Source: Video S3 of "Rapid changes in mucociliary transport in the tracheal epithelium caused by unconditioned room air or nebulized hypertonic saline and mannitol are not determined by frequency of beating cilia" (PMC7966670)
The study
The authors open lamb tracheas lengthwise, mount them flat with the epithelium facing up in a bath perfused from below at 38 °C, pass conditioned air over the surface at 25 L/min, and use video-microscopy to follow mucus transport and cilia beating second by second when the air is changed or an aerosol is added.

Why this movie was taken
It is the nebulized mannitol experiment. The tissue receives air at 38 °C and 100% relative humidity for 20 s, then 20% mannitol aerosol in the same air for 60 s. Left: unstained, monochrome view under coaxial light, filmed at 30 frames per second, about 920 × 615 µm; scale bar 100 µm. Natural particles on the mucus are tracked for mucus transport velocity (MTV); background flicker from beating cilia gives cilia beat frequency (CBF). Right: plot of CBF (blue, Hz) and MTV (orange, mm/min) over 0–100 s, with a white time cursor; grey shading marks nebulization (20–80 s).

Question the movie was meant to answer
Do mucus transport and cilia beating change during and just after nebulized mannitol, and if so, how and when?

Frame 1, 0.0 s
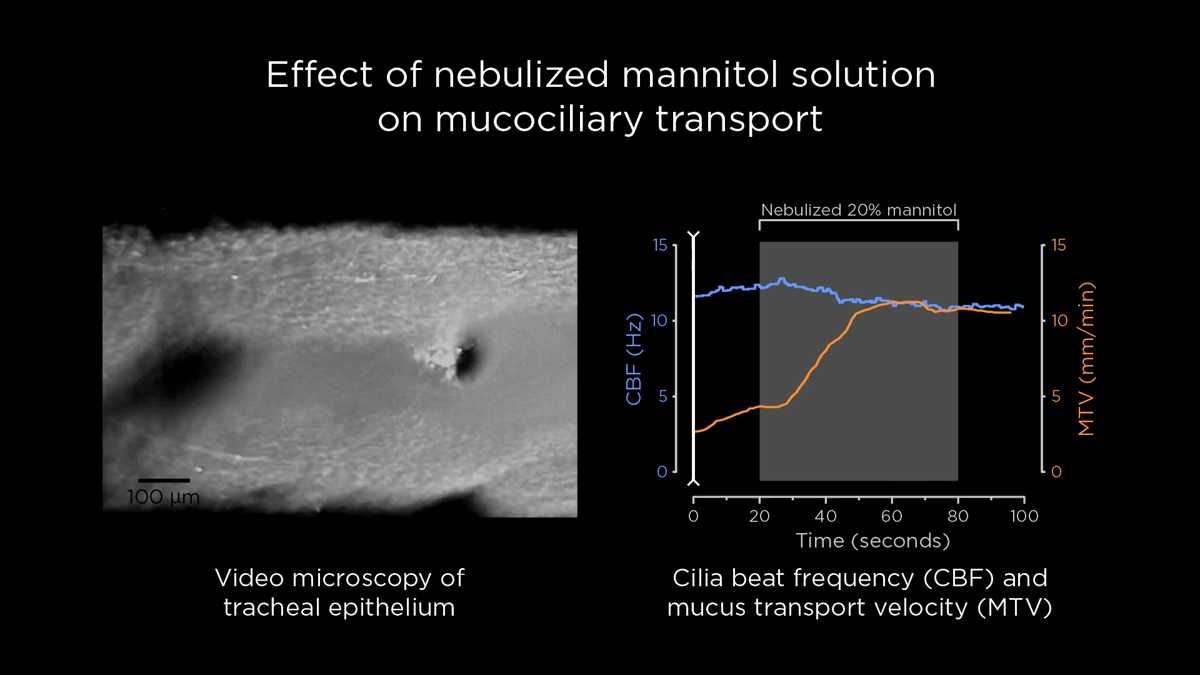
The tracheal epithelium clears its surface by coupling two layers: ciliated cells beat in a thin, watery periciliary layer, and their tips push the mucus above it. In mammalian airways generally, goblet cells and submucosal glands supply the mucins, while ion transport and osmosis set how hydrated the gel is. Clearance therefore depends on beat rate and also on how well the cilia engage the mucus, how viscous it is and how firmly it sticks.

The experiment separates these factors. Mannitol is a poorly absorbed sugar alcohol, so a 20% solution (roughly 1.1 osmol/L) should draw water from the tissue onto the surface, and the aerosol also deposits liquid directly. If hydration limits transport, mucus could speed up without faster cilia.

At this moment no mannitol has been given, and the tissue is in warm, saturated air. The cilia are already beating at about 11.6 Hz, yet the plotted mucus velocity is only about 2.7 mm/min, so baseline clearance is slow despite vigorous beating. The small bright particles and streaks on the textured surface are probably the natural mucus tracers. A bright granular clump with a dark crescent on one side may be mucus or shed cells standing proud of the surface, with the crescent as the shaded slope of mucus around it; it could also sit at a gland opening. A still frame cannot settle that or show motion.

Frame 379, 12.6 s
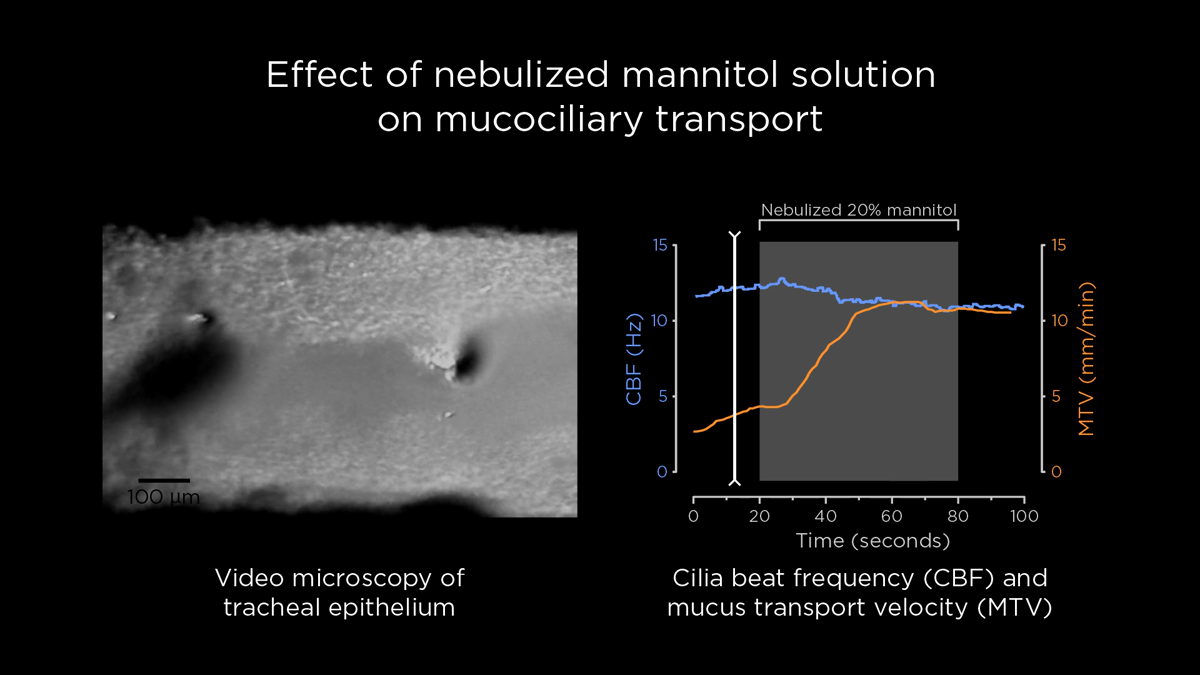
Before any mannitol arrives, the cilia carry the mucus steadily in one direction, but as a sheared sheet, with streams moving at different speeds. Tracers near one tissue margin move at only about 2.7-3.2 mm/min, those passing alongside the clump at about 4, and those near the opposite margin at about 5-6. Cilia everywhere push the same way, so the slow streams probably ride on thicker, stickier or less well engaged mucus. The clump itself stays put while particles slide past, so it is probably anchored or adherent material. I see no secretion leaving it.

The plotted MTV rises from about 2.7 to 3.8 mm/min, roughly 40%, while CBF rises from about 11.6 to 12.2 Hz. The tracers do not show that rise clearly: particles on the same path keep much the same speed or gain only slightly, and the first particles near the fast margin are already above the plotted value. Much of the plotted climb may therefore reflect which streams happen to carry trackable particles. A small recovery of surface liquid in saturated air remains possible, but is not demonstrated here.

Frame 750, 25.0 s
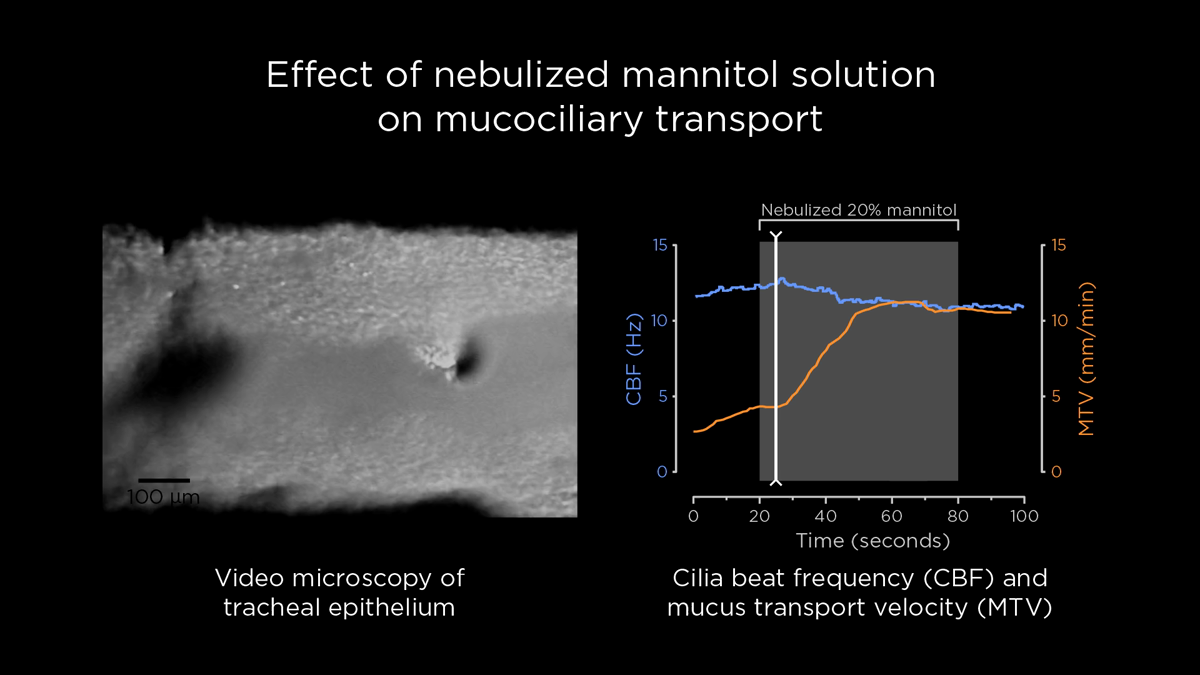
The mucus keeps its baseline pace, and the mannitol mist has probably only just reached this tissue. Nebulization is marked as starting at 20 s, yet the light on the field stays steady until about 24.6 s and then starts to slip by a few per cent. Droplets crossing the light path should dim it, so most of the past 5 s may have been aerosol delivery time.

The plotted MTV climbs from about 3.8 to 4.3 mm/min before nebulization and then stays flat, while CBF edges from about 12.2 to 12.4 Hz. The tracers again show less change than the plot: the slow stream near one margin holds about 2.9-3.2 mm/min, and particles near the opposite margin move at about 4.5-5. A dark irregularity at the slow margin advances at roughly 3 mm/min, in line with its neighbours. The clump stays in place.

So the tissue shows neither faster transport nor a distinct ciliary reaction, but this says little yet about how quickly mannitol works, because the surface may have received very little of it. No surface flooding is evident.

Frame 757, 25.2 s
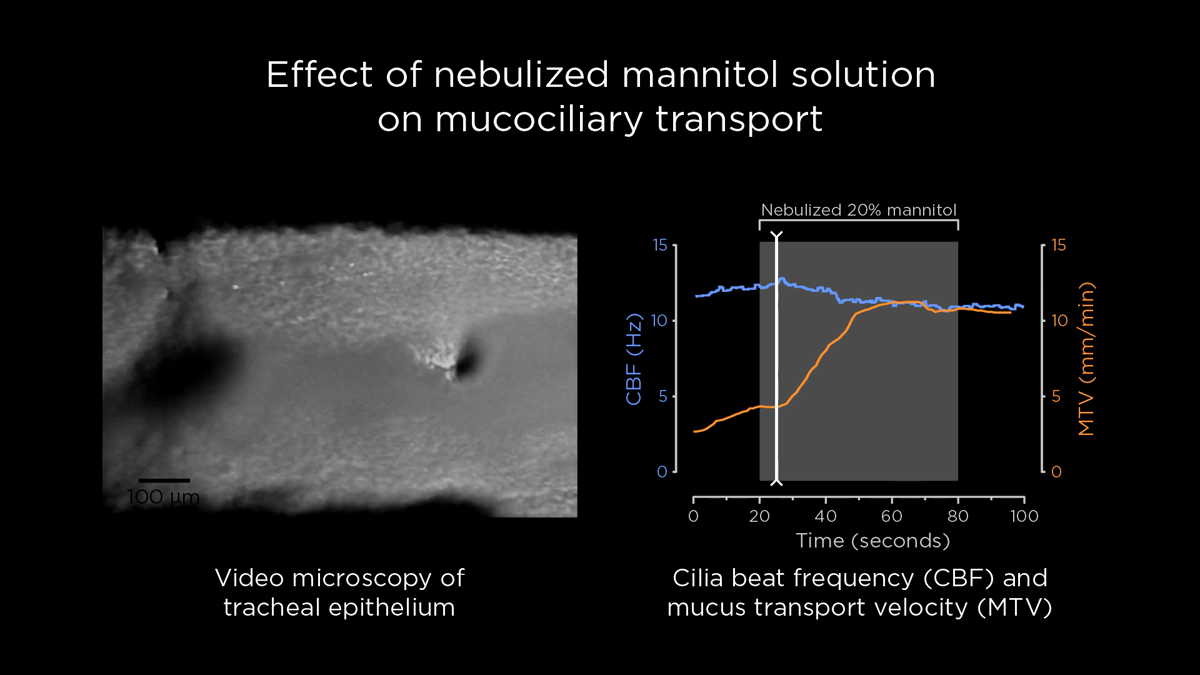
The mist now begins to cross the tissue: the field dims by about 12% in this 0.2 s, about 5 s after the nebulizer's marked start. The cilia complete only two or three beats in that time, so no response of the mucus is expected yet. Plotted MTV stays near 4.3 mm/min and CBF near 12.5 Hz.

The fine texture of the surface reshuffles, as beating cilia would make it do, while the clump and its dark crescent stay put. The notch in the surface layer near the slower margin shifts about 10-15 µm, roughly 3-4 mm/min, so the mucus there keeps its pre-mannitol pace. The shading between the notch and the large dark patch shimmers, as it did in the preceding second; under coaxial light this reports small changes of surface tilt and gives no sign of wetting.

A few bright specks near the same margin hold position while their neighbours move, so they are probably attached to the epithelium or are fixed reflections, unlike the drifting particles that serve as tracers.

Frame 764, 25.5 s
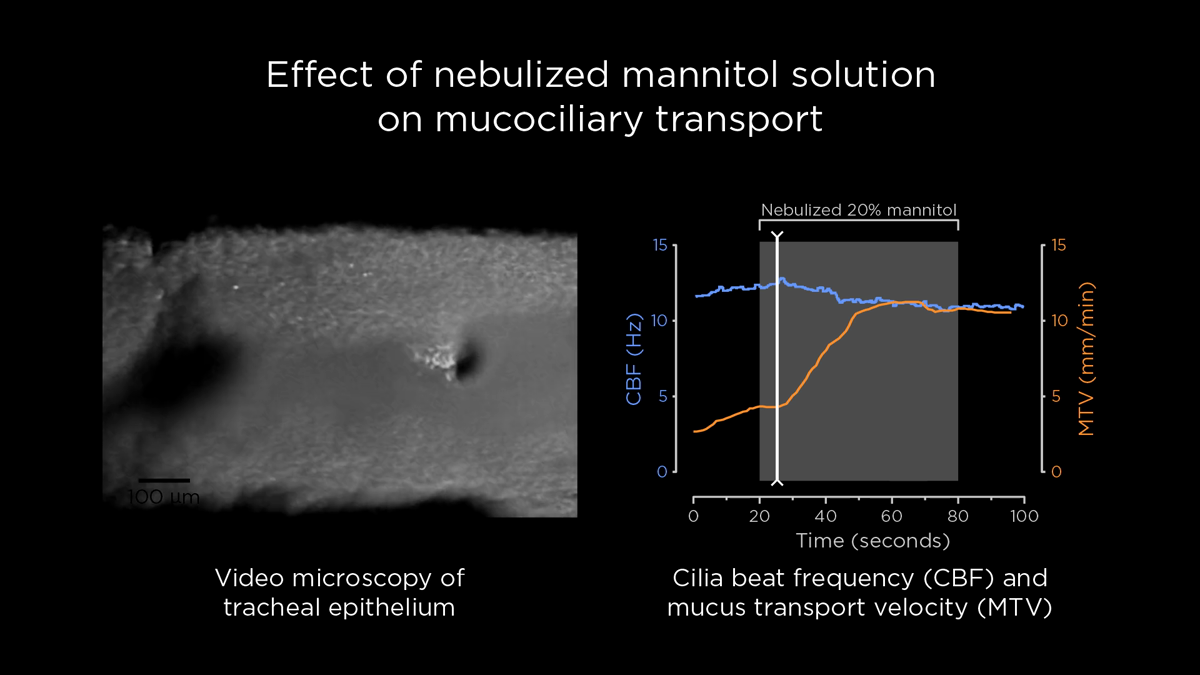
The mannitol mist sweeps over the tissue: the field loses about another fifth of its light in 0.2-0.3 s and starts to flicker, as drifting droplets would make it do. The surface relief and the clump lose none of their relative contrast, so the mist dims the view without blurring it. Nebulized mannitol is therefore demonstrably above the epithelium only now, some 5 s after the marked start.

The cilia manage about three beats in this time, and the mucus shows no response: MTV stays near 4.3 mm/min and CBF near 12.6 Hz. The notch near the slower margin and a bright grain beside it move on at roughly 3 mm/min, the earlier pace of that stream. The fine texture reshuffles again, while the clump and the brightest specks hold position.

Any effect of mannitol has to be timed from this arrival. Droplets must still settle, mix into the gel and draw water across the epithelium before coupling between cilia and mucus can change.

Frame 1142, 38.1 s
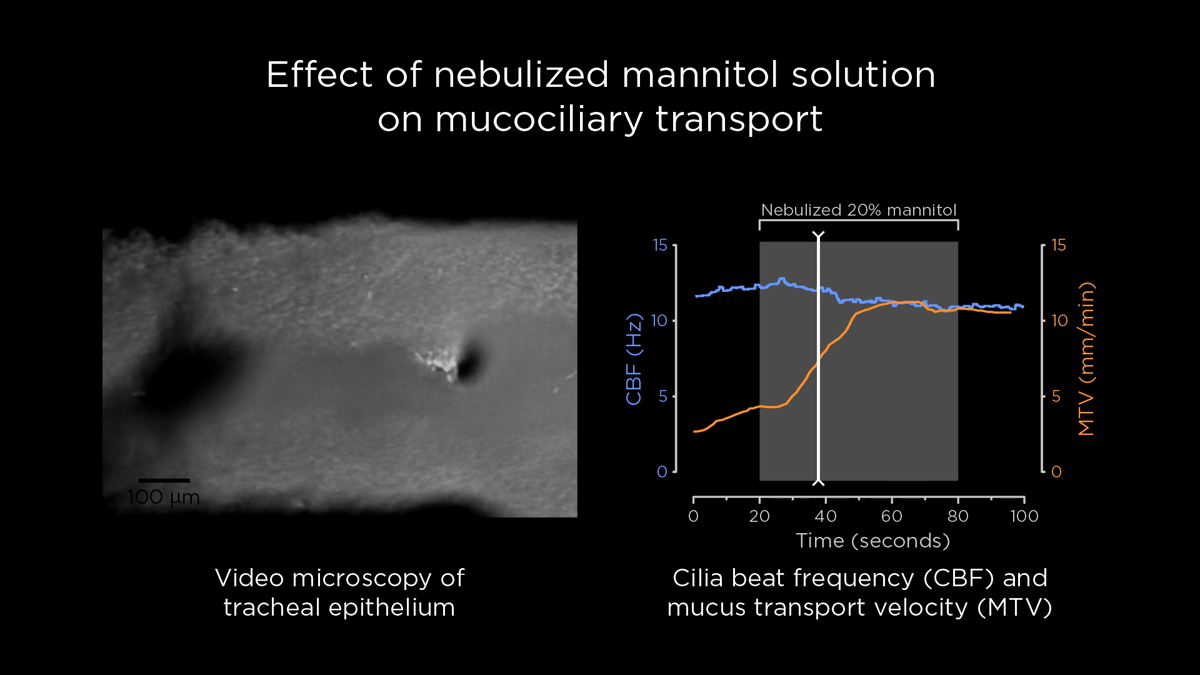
The mucus now responds clearly to mannitol, while the cilia do not speed up in step. Plotted MTV leaves its plateau at about 27-28 s, which is 7-8 s after the marked start but only 2-3 s after mist visibly reached the tissue, and climbs from about 4.3 to 7.4 mm/min. CBF peaks briefly near 12.8 Hz, then eases to about 12.1 Hz.

The tracers support this acceleration. Near the slower margin, particles that moved at about 3 mm/min go at about 4.6 by 29-32 s and 6-7 by 34-38 s. One elongated particle speeds up from about 5.5 to 6.6 mm/min after passing the anchored clump. Near the opposite margin mucus reaches about 7, so the two sides now nearly match: the slow streams gain most, as if they had been the most restrained.

Each beat carries mucus farther, from about 6 to 10 µm on average, so coupling or drag must have changed. Water drawn osmotically from the tissue, plus deposited aerosol liquid, probably deepens the surface liquid and loosens the gel or its adhesion; this movie alone cannot separate them. The slight CBF decline might reflect hyperosmotic stress or cooling. The clump stays put, so whatever anchors it has not yet released.

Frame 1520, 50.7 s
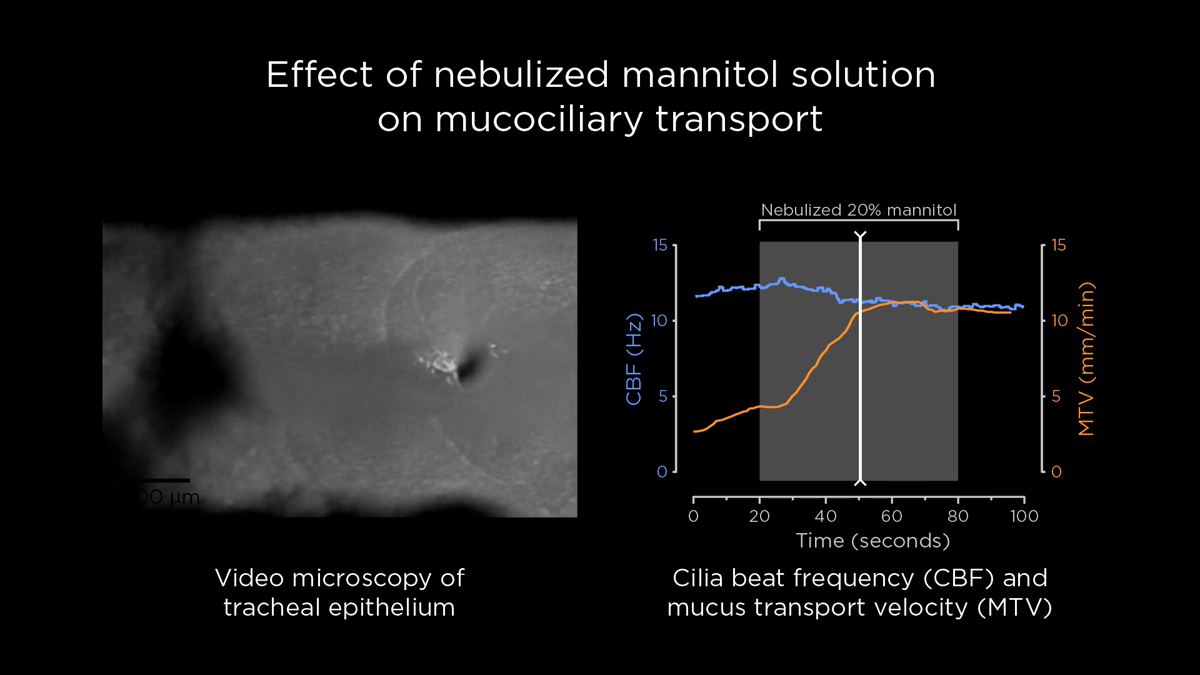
The mucus keeps accelerating while the cilia slow down, so the two are now clearly uncoupled. MTV rises from about 7.4 to 10.6 mm/min, its climb easing near the end, while CBF falls from about 12.1 to 11.3 Hz, mostly between 42 and 45 s, to just below its starting value. Mean mucus travel per beat grows from about 10 to 15-16 µm, which points to better coupling or lower drag.

The ragged margin and granular relief smooth out progressively. The mist arrived well before this and did not blur the view, so haze is an unlikely cause. In excised tracheas, surface relief reports ciliary motion while the liquid is about as deep as the cilia are long (PMC8827335), so the smoothing fits a deepening liquid layer, deposited or osmotically drawn, although a focus change may contribute.

Long curved ridges cross the field from about 46 s. One drapes over the anchored clump, pulls clear of it, and others follow, all travelling with the stream at very roughly 9-11 mm/min. They are probably folds or edges in the mucus sheet, carried along, not caught on the tissue.

The clump still holds. The slower beat might reflect hyperosmotic cell shrinkage, cooling or altered load; CBF alone cannot distinguish these.

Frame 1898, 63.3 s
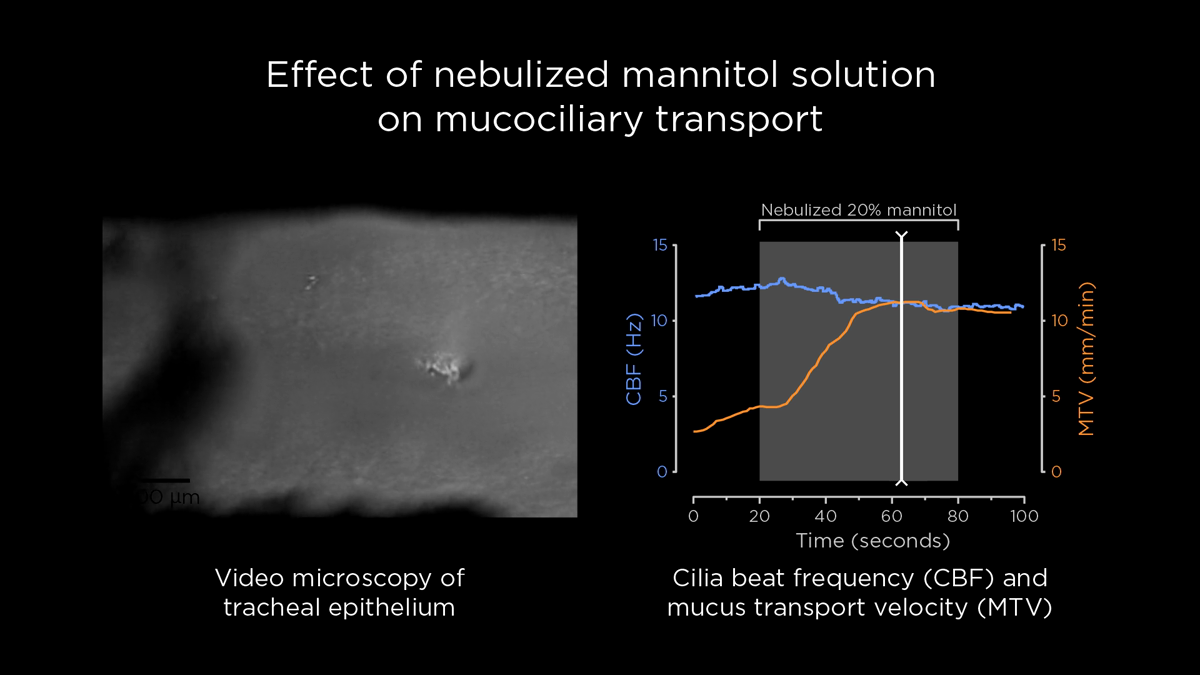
The mucus has reached a new, fast steady state while mannitol mist still hangs over it. MTV rises only from about 10.6 to 11.2 mm/min and then levels off, while CBF holds near 11.1-11.3 Hz. Mean mucus travel per beat settles near 17 µm. Extra water probably no longer improves coupling, and the speed of the cilia's forward stroke may now set the limit; a balance between water drawn in and removed is another possibility.

The tissue agrees, and now moves as one sheet. A row of particles toward the margin that was fast at baseline rides past at about 11 mm/min, while one on the formerly slow side goes at about 10.6. The last curved ridges sweep downstream with the gel and leave the field by about 54 s, so they were travelling mucus folds. The surface stays smooth.

The clump remains anchored, but the dark crescent beside it shrinks steadily to a sliver. A gland opening would not close up evenly in this way, so the crescent was probably the shaded slope of mucus around a raised clump, now being levelled by liquid. Focus could contribute.

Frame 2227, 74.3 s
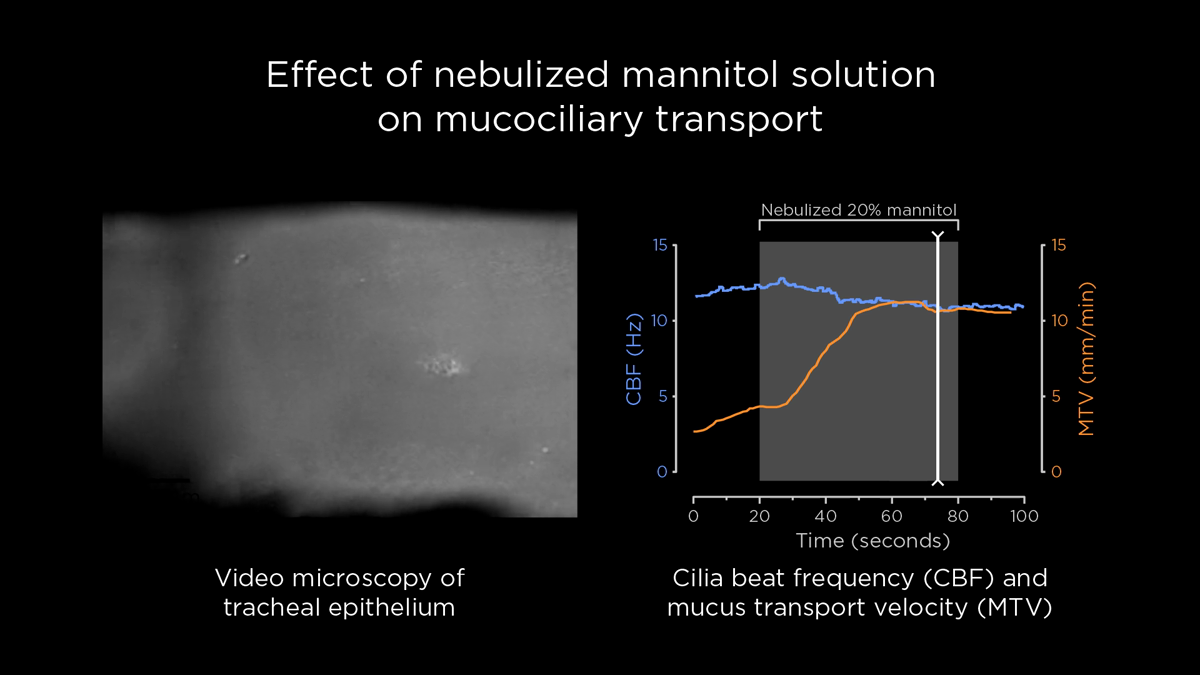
Mucus transport stays at its fast plateau, and small changes in speed now roughly follow the cilia. MTV holds near 11.2 mm/min until about 68 s, then dips to about 10.6, while CBF slips from about 11.1 to 10.9 Hz. Mean travel per beat therefore stays near 16-17 µm, which fits my suggestion that coupling is close to its limit and beat rate matters more again, though the dip is small enough to reflect tracer sampling.

The tissue confirms the pace: one particle pair travels at about 10.5-11 mm/min early on, and a later one at about 10.5 on a nearly parallel path.

The surface keeps levelling. The large shadowed patch lightens, the dark crescent beside the clump is gone by about 66 s, and the clump, still in place, loses about two thirds of its relative contrast and becomes a flat granular patch. The mist is no denser than before, so it does not explain this. Liquid is probably flattening the slopes and covering the clump, although a shift of focus as the surface rises could also soften it. Continued mannitol thus changes the surface without further speeding transport.

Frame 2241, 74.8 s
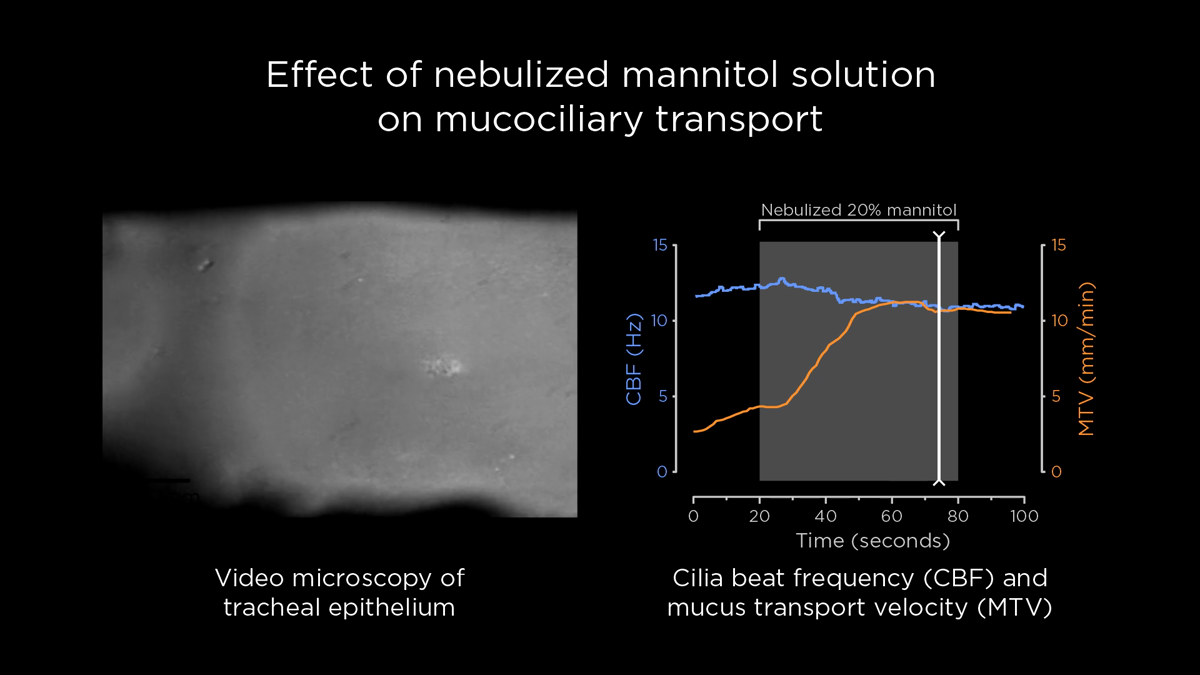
The cilia are driving the mucus as a coherent, fast-moving sheet, with no sign of further acceleration. Over about five beats, an elongated particle pair near one tissue margin and a separate pair near the opposite margin, some 400 µm apart across the flow, advance in nearly the same direction at about 10 mm/min, consistent with the plotted MTV near 10.6. CBF stays near 10.9 Hz. At baseline these two sides differed almost twofold, so wetting has removed the drag that held one side back, or joined the mucus into one layer that many cilia move together; liquid flowing together could look similar.

The mist is thinning: the field brightens by about a fifth in this half second, about 5 s before nebulization is marked as ending. As the view clears, the clump and the fine relief do not regain their relative contrast. Their softening is therefore a real change of the surface or of focus, and not the haze, which strengthens the case that liquid has covered them.

The clump and a small bright speck nearer the first margin stay put as tracers move past, so they are probably attached to the epithelium.

